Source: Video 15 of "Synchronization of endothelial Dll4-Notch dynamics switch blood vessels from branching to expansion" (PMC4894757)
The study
The authors follow expression of the Notch ligand Dll4 in endothelial cells of sprouting vessels, in mouse retinas and in embryoid bodies grown from mouse embryonic stem cells, and compare normal with high Vegf.

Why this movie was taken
It is one of several live recordings of sprouts in collagen I gel. The embryoid body carries one extra Dll4 gene copy linked to dVenus (3Dll4-dVenus) and is in high Vegf (500 ng/ml; normal is 50). dVenus is a destabilised fluorescent protein (half-life about 15 min) reporting recent Dll4 expression, shown as an intensity heatmap. Single panel. Grey 10 µm spheres are added tracking marks, not cells; in this analysis a sphere at the sprout tip follows its position. The coloured line appears to be the sphere's track, coloured by time (bar at lower right). Confocal z-stacks every 30 min; scale bar 20 µm; clock printed. The sequence may be replayed with overlays, so the clock may restart.

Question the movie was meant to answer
How do reporter intensity across the sprout and sprout tip position change over time in high Vegf, and are they related?

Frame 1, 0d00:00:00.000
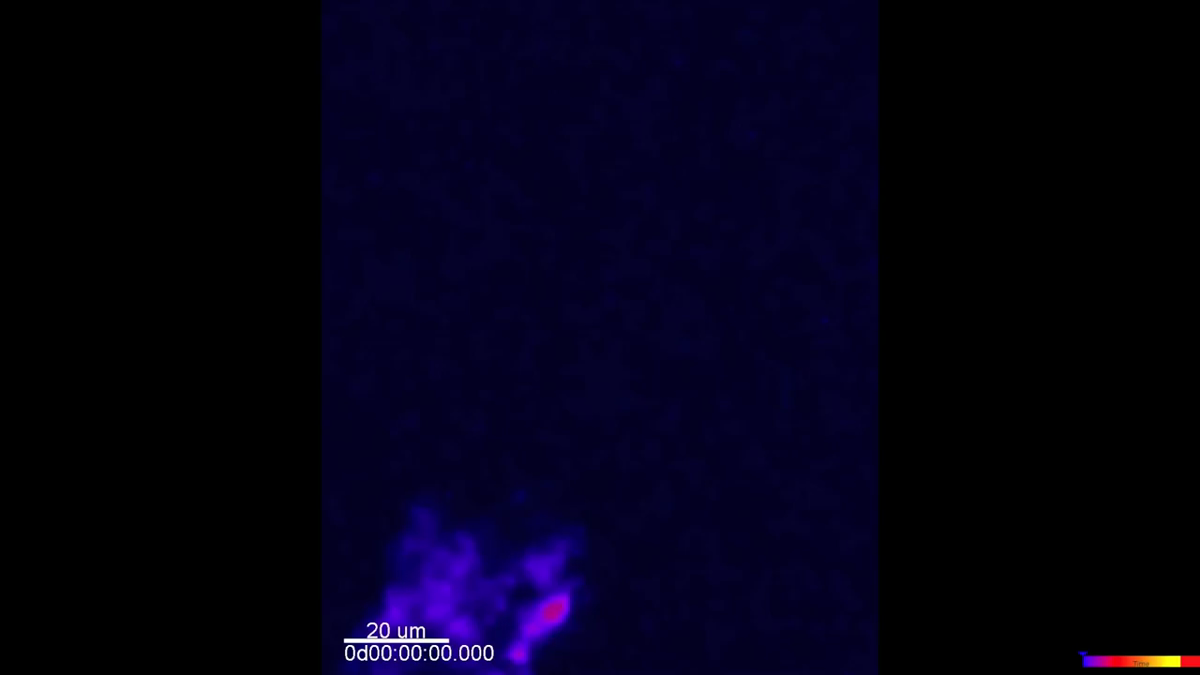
An endothelial sprout is entering collagen I gel from an embryoid body. Vegf, acting through Vegfr2, normally raises Dll4 in these cells. Dll4 activates Notch in neighbours, which lowers their Vegf responsiveness and Dll4. This lateral inhibition usually separates Dll4-high leading cells from Dll4-low followers, and cells can swap these roles as the sprout moves. From other work, excess Vegf is thought to strengthen the feedback enough that neighbours rise and fall together instead of diverging. The movie can test whether that happens here and whether it relates to tip advance. Because dVenus lasts only about 15 min, it follows falls as well as rises in expression, although 30 min sampling would miss faster changes, and the extra Dll4 copy may itself add to Notch signalling.

At the start, the sprout reaches only about 30 µm into view, with dark gel ahead. Its front has two lobes, both with mostly low dVenus, so most visible cells have expressed little Dll4 recently. One elongated cell, or part of one, is moderately brighter just behind the front of one lobe. Expression is therefore low but uneven, and the strongest is not at the very tip. A single time point cannot show whether this difference is stable or part of a fluctuation, and cells without reporter would be invisible here.

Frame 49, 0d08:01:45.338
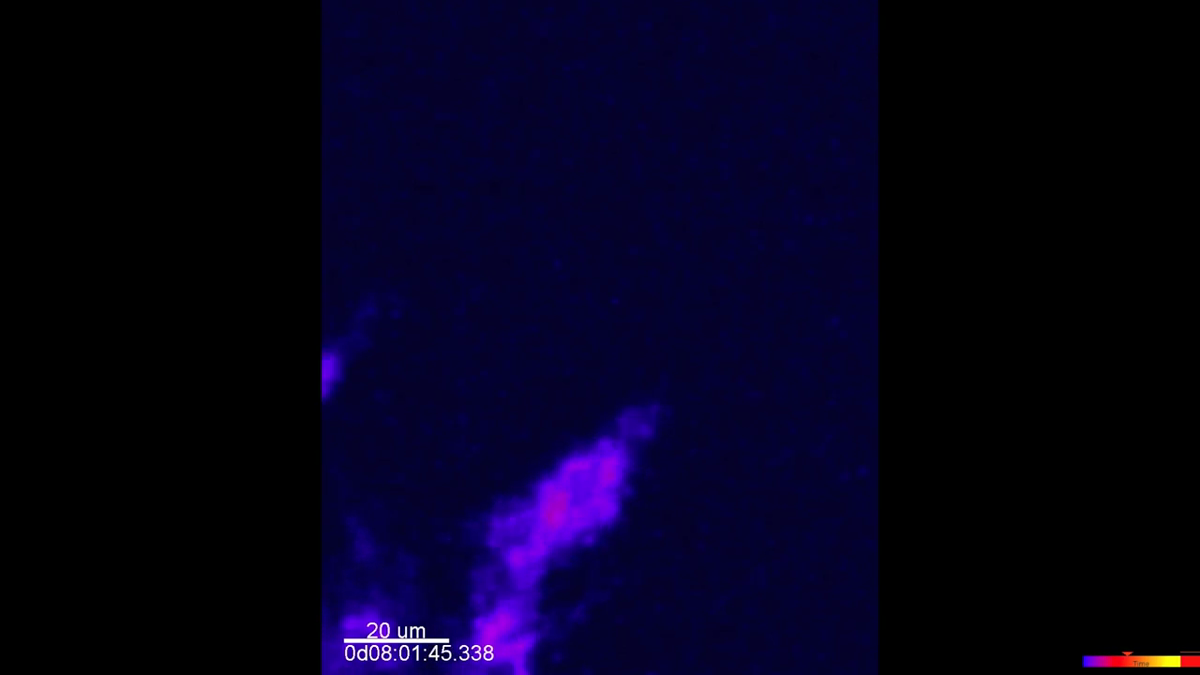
The sprout advances, stalls, pulls back and then reaches out again, while dVenus rises and becomes more alike along its length. One cell, or a large process, pushes out from the front lobe and gains roughly 27 µm in the first 2.5 h, with only about 5 µm more by 3.5 h. By 6.5 h it has shortened by about 17 µm, and by 8 h a faint protrusion has regained most of that ground.

The Dll4-brightest cell stays behind the front and stays bright while it slides toward the base, largely out of view by about 6 h, so high Dll4 did not mark the leader here. The cells behind the leader move up to join it by 5.5 h. Leader and followers brighten from about 5 h, as the tip recoils, and keep that higher dVenus through 8 h, when the tip is reaching again. This fits neighbours rising together under high Vegf, though crowding or overlap could add signal and no shared fall is evident yet. Because the level stays high through both recoil and regrowth, it does not follow tip direction. Another reporter-positive cell or sprout has appeared at the field's edge.

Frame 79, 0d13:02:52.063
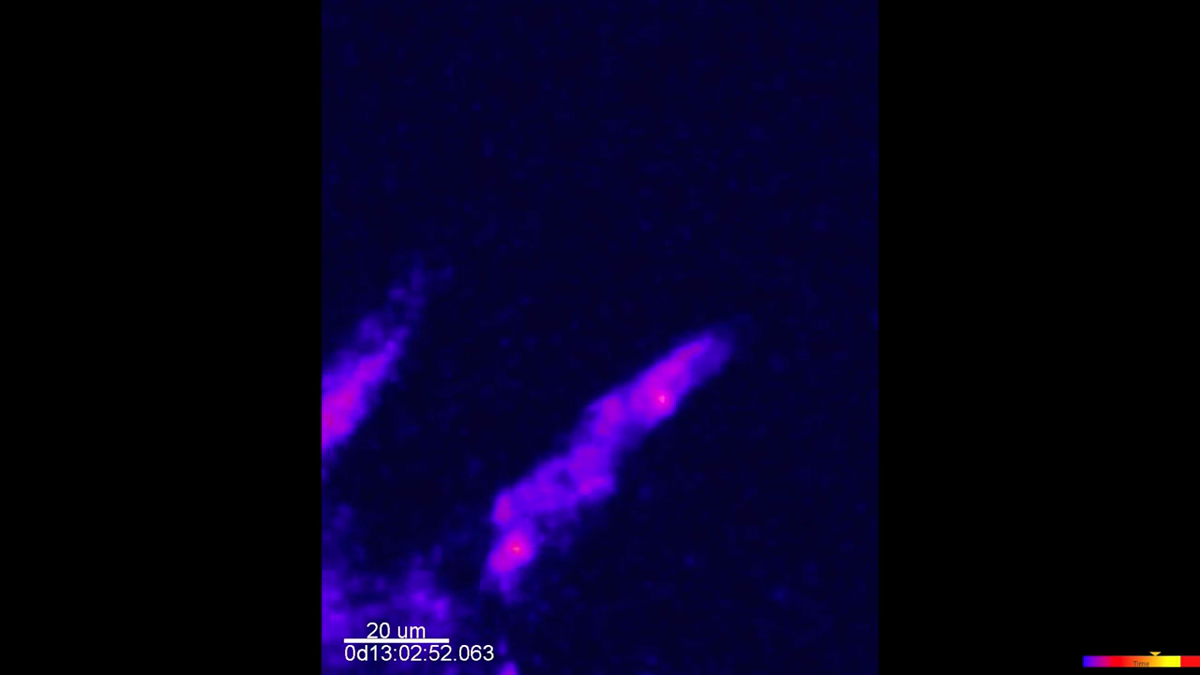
The sprout alternates retreat with regrowth, then makes a quick advance. Its tip pulls back about 10 µm by 9–9.5 h, regains that ground by 11 h, holds until 12 h, then moves roughly 15 µm in an hour, most of it in the last half hour. Meanwhile the broad cell mass narrows into a slender column, probably as cells elongate and pull forward along the collagen.

The leader stays bright, rising only slightly between 9.5 and 12 h, and a rear cell brightens clearly from 10 h. By 13 h both ends hold small dVenus peaks with dimmer cells between, so Dll4 expression is shared but patchy, giving only partial support for neighbours moving together; no clear common fall is visible. The fast advance comes with the leader still bright, so high Dll4 does not by itself stop the front from reaching.

The neighbouring sprout also extends and brightens by 12 h, perhaps responding to the same Vegf, before its dim front fades or draws back by 13 h. The main sprout's reporter link to the base is lost, through separation, reporter-low cells or cells leaving the imaged depth.

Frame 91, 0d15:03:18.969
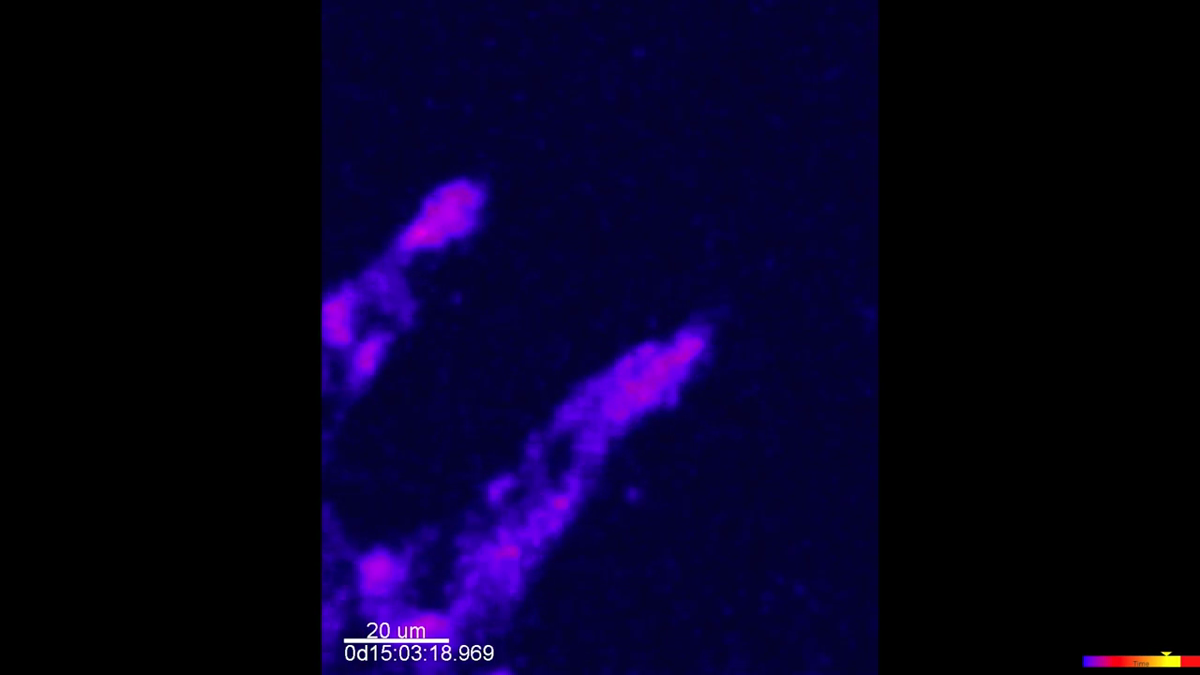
The leader cell is probing the gel without sustained advance. It pulls back about 8 µm by 13.5 h, compacting into a broad body, then sends out a thin process by 14.5 h that is partly withdrawn by 15 h. The previous note's fast advance was therefore largely temporary, probably protrusion more than lasting migration.

The leader's dVenus rises as it compacts and stays high to 14 h, then falls modestly. The cells behind it dim more clearly by 14 h, and the peak in the rear cell fades by 14.5 h. This is the first hint of a shared fall, as synchronised Notch feedback would predict, but followers dim before the leader, and stretching or cell movement in depth could thin their signal. The process extends as Dll4 reporter falls, yet retracts with it still low, so no consistent link to tip position emerges.

The neighbouring sprout's front gains about 20 µm, mostly by 14.5 h, and brightens while the main sprout dims, so the two sprouts are not in step. Reporter-positive cells again join the main sprout to its base; dark gaps among them could be dVenus-low cells, spaces or an early lumen.

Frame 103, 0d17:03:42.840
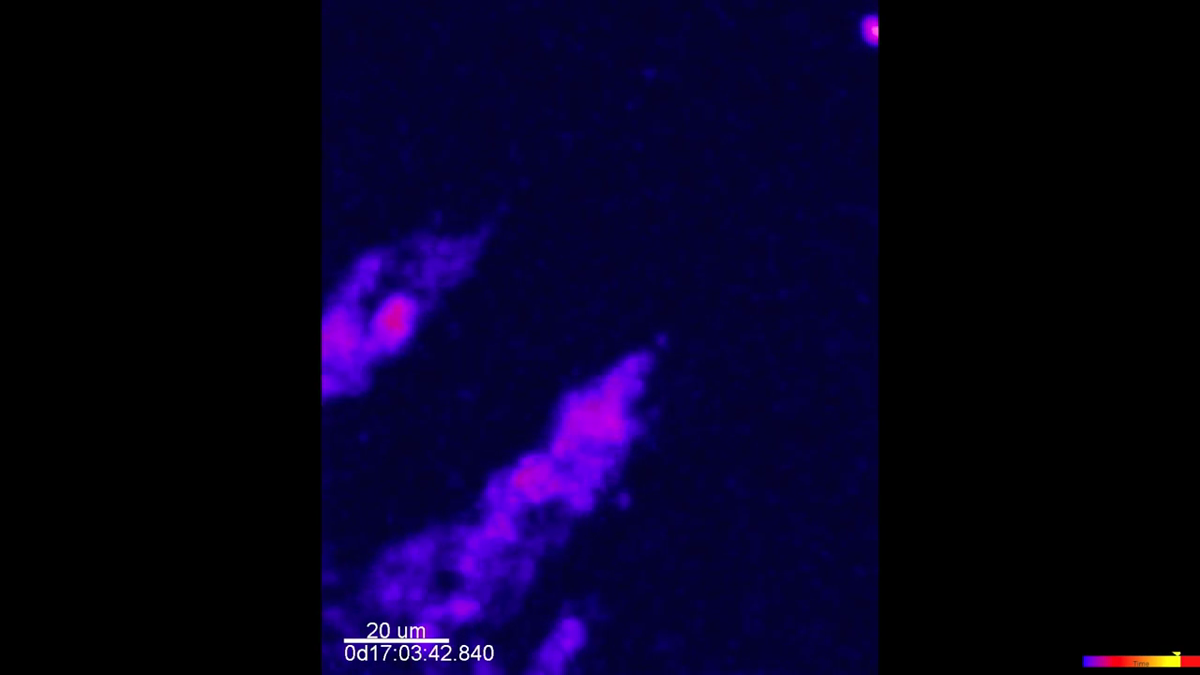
The leader cell reaches and pulls back again. It holds a compact body while a thin process gains about 7 µm by 16 h, then withdraws it, mostly after 16.5 h, ending well below its 15 h position. A dark gap behind the leader widens until 16 h and closes as followers push forward or brighten, so this gap was probably a space between loosely joined cells, not a lasting lumen.

The leader's dVenus recovers by 15.5 h, but the followers stay dim until 16 h, so leader and followers part company after the shared fall. A follower then brightens by 16.5 h and both are bright at 17 h. This fits neighbours rising together only with a delay of about an hour, and crowding in the shortening sprout could add to it. dVenus stays moderate in the leader's body through extension and retraction, again giving no simple link to tip position.

The neighbouring sprout behaves differently: its bright leading cell retreats and fades after 16 h while a rear cell brightens strongly. A dimmer cell probably takes the front, suggesting position exchange, though overlap leaves cell identity uncertain. Such divergence argues against uniform synchrony.

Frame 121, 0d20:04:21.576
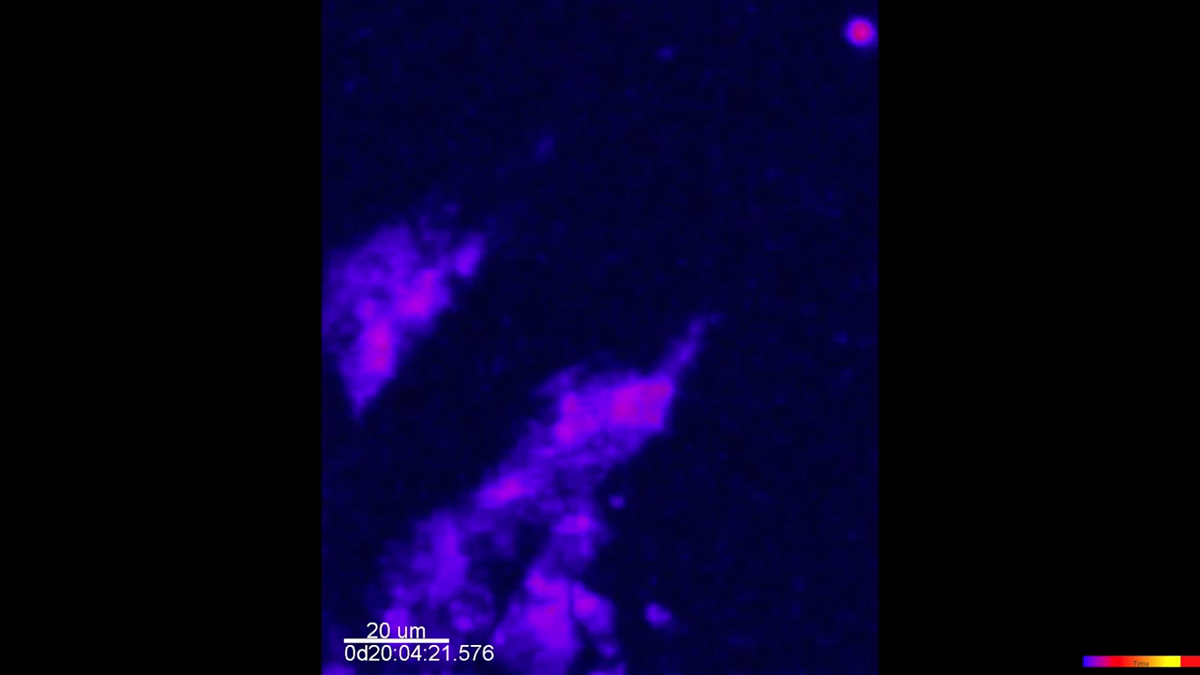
The leader region makes another probing cycle, this time with a net gain. It withdraws its thin process into a blunt body by 17.5 h, reaches out faintly by 18 h, then fills the extension with a thick, reporter-bright arm that ends about 15 µm beyond the 17 h tip at 19.5 h. It then gives back about 5 µm. The notch between arm and older body suggests a second cell may be overtaking the leader, though one branching cell could look the same.

dVenus stays strong at the front during this advance while most followers dim between 18.5 and 19.5 h. The likeness of leader and follower at 17 h was therefore temporary, more like lateral inhibition than synchrony. In the neighbouring sprout, the bright rear cell moves forward by 18 h, still bright, with little tip gain, so high Dll4 does not reliably accompany advance.

A third bright cell or sprout extends roughly 20 µm to the main sprout's flank by 19 h; they may be joining, or overlapping in depth.

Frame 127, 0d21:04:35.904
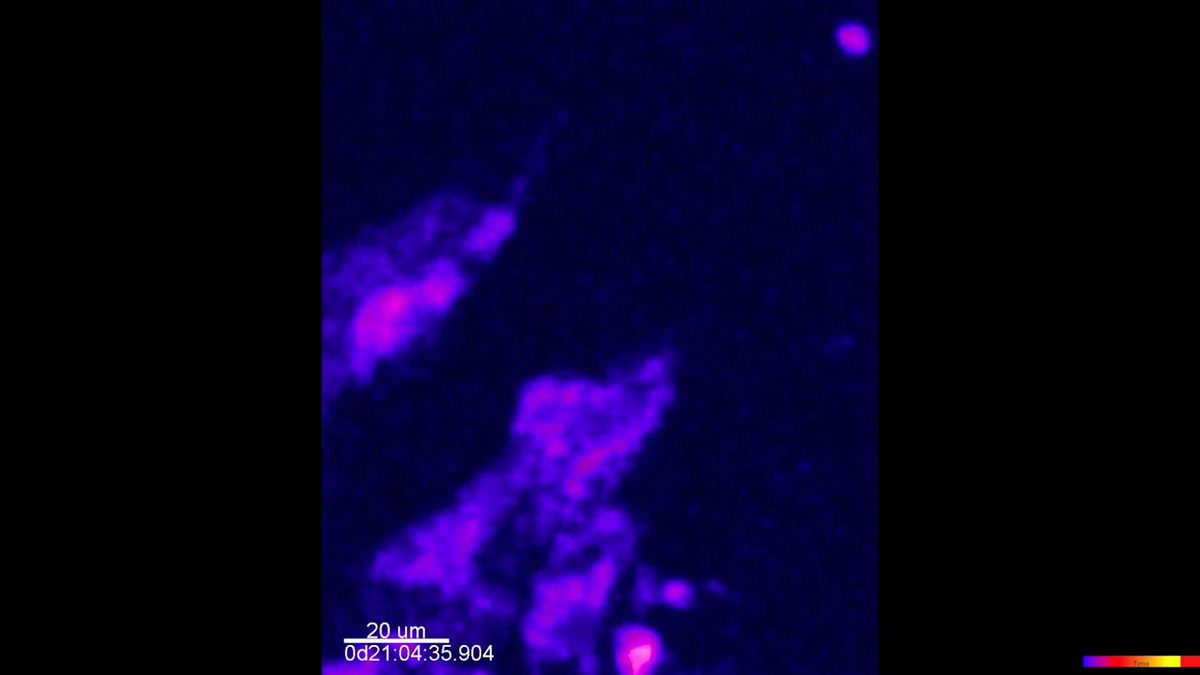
The main sprout loses its extended front and its clear Dll4 leader. Its thick front stays reporter-bright at 20.5 h while the thin process fades. By 21 h the tip has pulled back roughly 10 µm, and the front has broadened into a blunt lobe beside a narrower arm. This favours two cells sharing the front, although one spreading cell remains possible.

dVenus falls at the front mainly after 20.5 h, while a rear follower brightens slightly, leaving the sprout more uniform. The leader-follower difference at 19.5 h was therefore also transient. Levels converge by opposite changes, not by a shared fall, and the retraction starts before most of the reporter drop in this interval.

In the neighbouring sprout, the small front cell advances about 6 µm behind a long, thin process, probably a filopodium, with only moderate dVenus. The cell behind it brightens strongly by 21 h, so again the Dll4 peak lies behind the tip. A very bright rounded body near the main sprout's base may be a rounded cell or debris.

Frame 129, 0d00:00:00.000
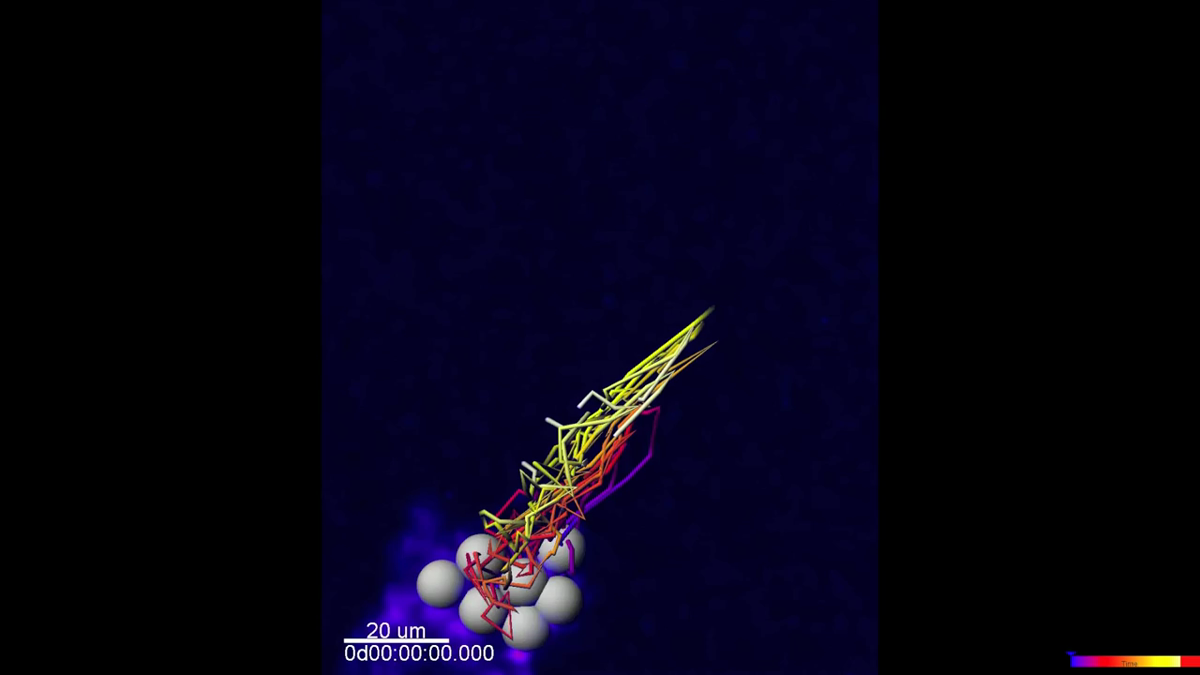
The sprout has not returned to its starting state: the recording is replaying from 0 h, now with tracks of later movement laid over the young sprout. About seven spheres mark points across the front, suggesting that followers or internal positions were tracked as well as the tip. They hide much of the dVenus, so this frame adds no new Dll4 evidence.

The tracks support repeated reach and retreat along one main axis. Early paths extend roughly 30 µm and turn back. Middle-time paths are split between a tangle near the base, probably followers, and a stretch further forward. Late paths reach about 50 µm beyond the starting front, with several ending short of their furthest reach. The sprout therefore gains ground overall, through many reversals. The shared axis probably reflects sprout polarity or collagen alignment. Some late steps are so long and straight that, at 30 min sampling, they more likely reflect rapid protrusion or a switch of tracked feature than whole-cell migration. Whether Dll4 changes match these moves cannot be read from the tracks alone.

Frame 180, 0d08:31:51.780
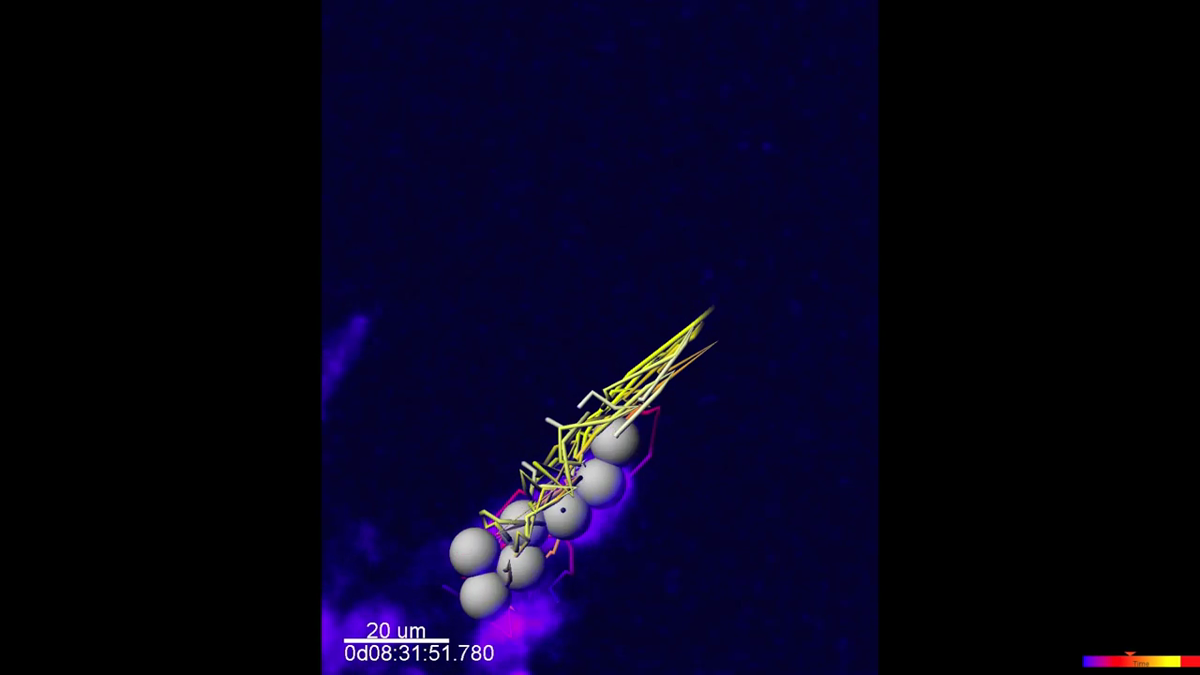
The replay traces the sprout's first reach-and-retreat cycle, and the spheres confirm the earlier reading. The front sphere advances about 27 µm by 2.5 h and gains about 5 µm more before 4 h. It then falls back roughly 17 µm by 7 h, recovers most of that by 8 h and slips again by 8.5 h. Spheres that began as a cluster string out along one axis as the sprout lengthens, but the rear ones do not follow the front in step, so much of this looks like stretching and protrusion instead of collective migration. They sit about 10 µm apart, closer than the usual length of an elongated endothelial cell, so they probably sample positions along the sprout, not single cells.

The Dll4-brightest cell lies outside the tracked column from 2.5 h to 5.5 h, and may be left out of the measurement. The side lobe moves in to join the main column between 4 and 5.5 h, leaving only dim cells at its old place, and the joined column is brighter by 7–8.5 h where the spheres leave it visible. This fits a shared rise, though spheres hide much signal.

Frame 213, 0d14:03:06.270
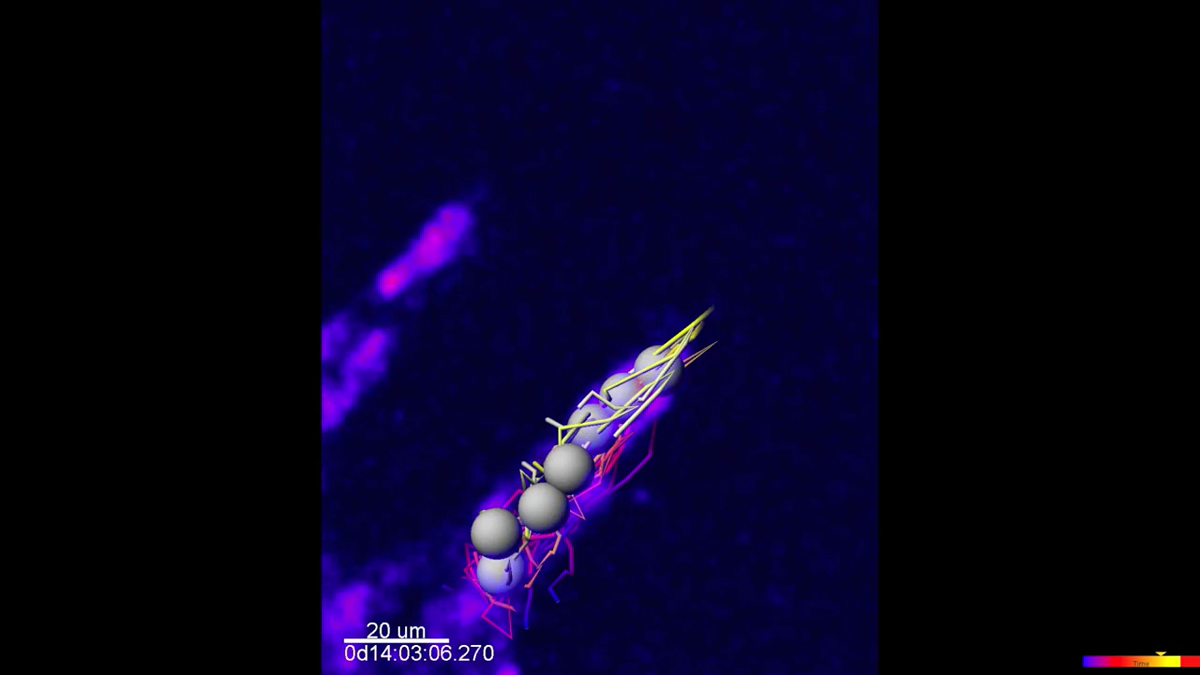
The main sprout gains ground by overshooting and recoiling, as the original run suggested. Its tip sphere drops about 7 µm by 9 h, recovers by 10 h, advances again by 11 h and pauses until 12 h. It then jumps about 18 µm in an hour, mostly in the second half hour, and gives back about 12 µm by 14 h, for a net gain near 16 µm since 8.5 h. Such quick partial reversal still suggests protrusion more than whole-cell migration.

The bunched rear spheres fall into a single, evenly spaced file between 12 and 13 h. This fits a stretching sprout sampled at intervals, so their tracks need not follow cells.

Visible dVenus along the flank looks weaker at 13 h than at 12 h, but the spheres then cover the narrowed column; the unmarked run showed the leader bright before, during and after this jump, so the jump has no matching change in its Dll4 peak. In the neighbouring sprout, the rear is brightest at 12–13 h and the front cell by 14 h, through either induction of Dll4 there or forward movement of the bright cell, again not a shared rise.

